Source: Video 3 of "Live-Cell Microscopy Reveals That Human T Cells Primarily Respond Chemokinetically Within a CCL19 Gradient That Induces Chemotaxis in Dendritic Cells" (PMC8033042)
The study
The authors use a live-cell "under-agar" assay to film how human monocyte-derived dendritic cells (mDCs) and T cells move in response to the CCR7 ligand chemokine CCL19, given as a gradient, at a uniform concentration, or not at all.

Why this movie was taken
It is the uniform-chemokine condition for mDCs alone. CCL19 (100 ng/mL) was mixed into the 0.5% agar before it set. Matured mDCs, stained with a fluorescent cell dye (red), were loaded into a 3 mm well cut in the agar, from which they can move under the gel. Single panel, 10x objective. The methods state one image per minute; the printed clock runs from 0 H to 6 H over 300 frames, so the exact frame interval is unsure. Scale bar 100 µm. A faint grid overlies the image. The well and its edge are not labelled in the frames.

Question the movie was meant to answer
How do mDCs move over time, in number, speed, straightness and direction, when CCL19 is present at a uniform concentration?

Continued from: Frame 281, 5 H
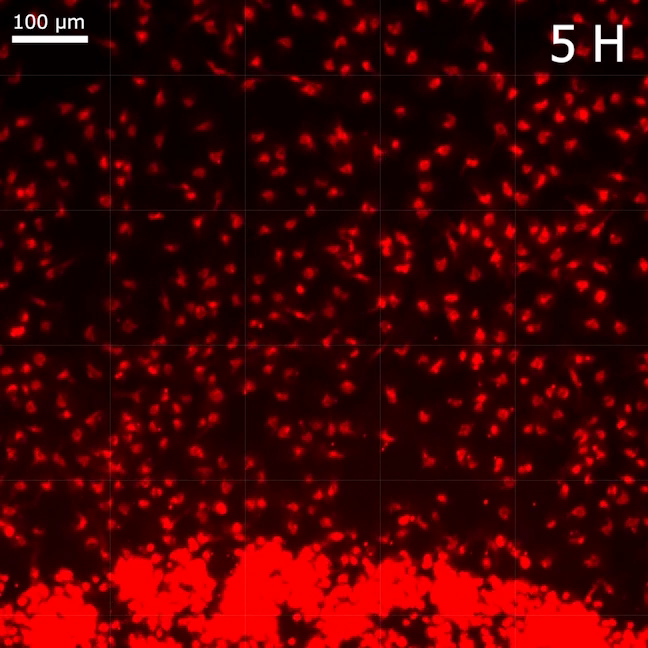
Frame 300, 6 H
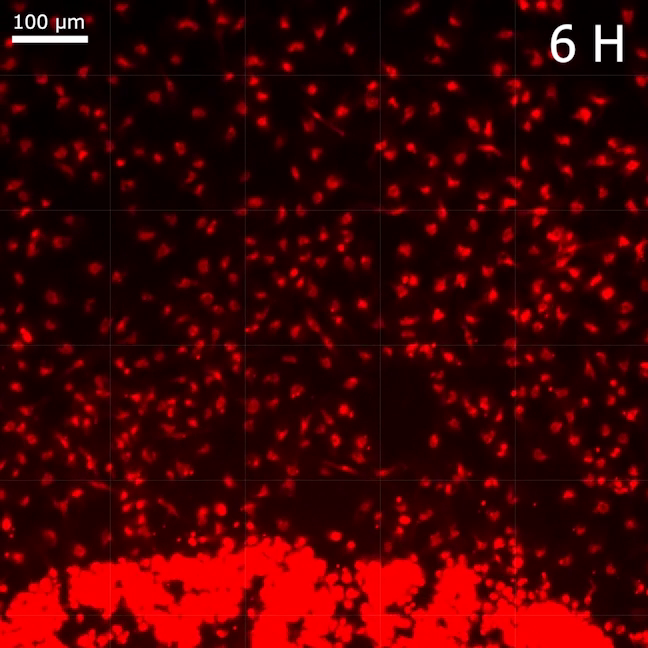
The mDCs are still crawling at nearly 4 µm/min when the recording ends at 6 H, so motility under uniform CCL19 has not tired, but the shared outward heading has largely dissolved. In these last 23 minutes only 65% of stretches gain ground and 20% clearly head back, leaving an outward drift of about 0.9 µm/min, against 3.3 at the start.

The sparse band right of centre gives way to a cell-poor patch about 90 µm farther out, roughly single-cell speed, as cells appear behind it. The patch then hardly moves for about 10 minutes. At about 125 µm across, it is still within what chance spacing would leave. The large, bright mDC shifts only about 10 µm while others bunch against it. Having moved roughly 145 µm nearer the well since before 3 H, it shows how independent a heading can be.

The packed mass rejoins on the left while its right half loosens into rounded cells; its interior is now only about half filled.

Sustained speed with fading direction fits chemokinesis throughout and an early directional influence that weakens. A self-made CCL19 gradient that runs down, loss of persistence, or the flattening of cell density could each do this; the movie cannot choose between them.

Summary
Mature dendritic cells leave a packed well and crawl beneath agar containing uniform CCL19. In other work, CCL19 binding to CCR7 signals through Gi and polarises actin, while confinement favours fast, amoeboid crawling. At 0 H, about a hundred dispersed mDCs fringe the mass, with leaders about 200 µm ahead. For the first hour or so almost every cell, front and rear alike, crawls nearly straight outward as a broad wave, with leaders at 4–6 µm/min. The bulk front advances at about 3.6, then 3.1, then 2.7 µm/min, and by 2–3 H the wave fills the field.

Thereafter speed persists but direction fades. Cells still crawl at nearly 4 µm/min at 6 H, yet the share gaining outward ground over about ten minutes falls from 99% to 65%, and outward drift from 3.3 to 0.9 µm/min. Net supply beside the well drops to roughly a quarter to a third, so arrivals and departures roughly balance. The packed mass keeps its edge while its interior empties from nearly 90% to about half filled.

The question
Number: dispersed mDCs in view rise about fourfold, from roughly 110 to 435 by 2 H, then plateau near 450; cells leaving view make this an underestimate. Speed: median crawling speed changes little, from about 3.9 to 3.7 µm/min. Straightness: net distance over path length, taken across 36 minutes, falls from about 0.9 to 0.6. Direction: strongly outward at first, weakly outward by 6 H. The 0–2 H frames show the advance best, and 4–6 H the loss of alignment.

The study's own movies help. Without chemokine, only about 25 to 110 mDCs are out, crawling at about 2.5 µm/min with only 55–65% gaining ground outward. With a CCL19 gradient, late cells still head outward in more than 80% of stretches. Uniform CCL19 therefore appears to increase emergence, speed and persistence, but not to hold direction as a gradient does. This compares single movies, not replicates.

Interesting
1. Direction fades while speed holds, with no imposed gradient at any time. In other work, CCR7 delivers CCL19 for degradation (PMC9101108), and mouse dendritic cells lost direction within about 20 s of a switch from gradient to uniform CCL19 (PMC9395945). Self-made gradients predict a guided front, random cells behind and a falling share of guided cells (PMC4794234). The falling share matches; the split does not, since early followers are as aligned as leaders and later alignment is similar at all distances in view. Confidence in the fading is high, in self-guidance low. Flattening cell density or receptor desensitisation could contribute. Imaging labelled CCL19, varying cell density and using CCR7-deficient cells would test it.

2. Cell-poor patches about 100 µm wide recur; one is clear right of centre at 6 H. They are no larger than random placement at the same density would give, and cells are, if anything, more evenly spaced than random. The patches are real but probably need no special cause. Even spacing could reflect cells avoiding contact. Recording what tracked neighbours do when they meet would test this.

3. One large, bright mDC, followed from just before 3 H to 6 H, ends about 145 µm nearer the well while its neighbours drift outward. Rod-like cells often lag but sometimes keep pace. Different CCR7 levels or maturation, a cell doublet, or slow rear release could contribute. Confidence is high for the variation, low for mechanism. Imaging actin and myosin, perturbing integrins or ROCK, and linking tracks to CCR7 staining would test this.

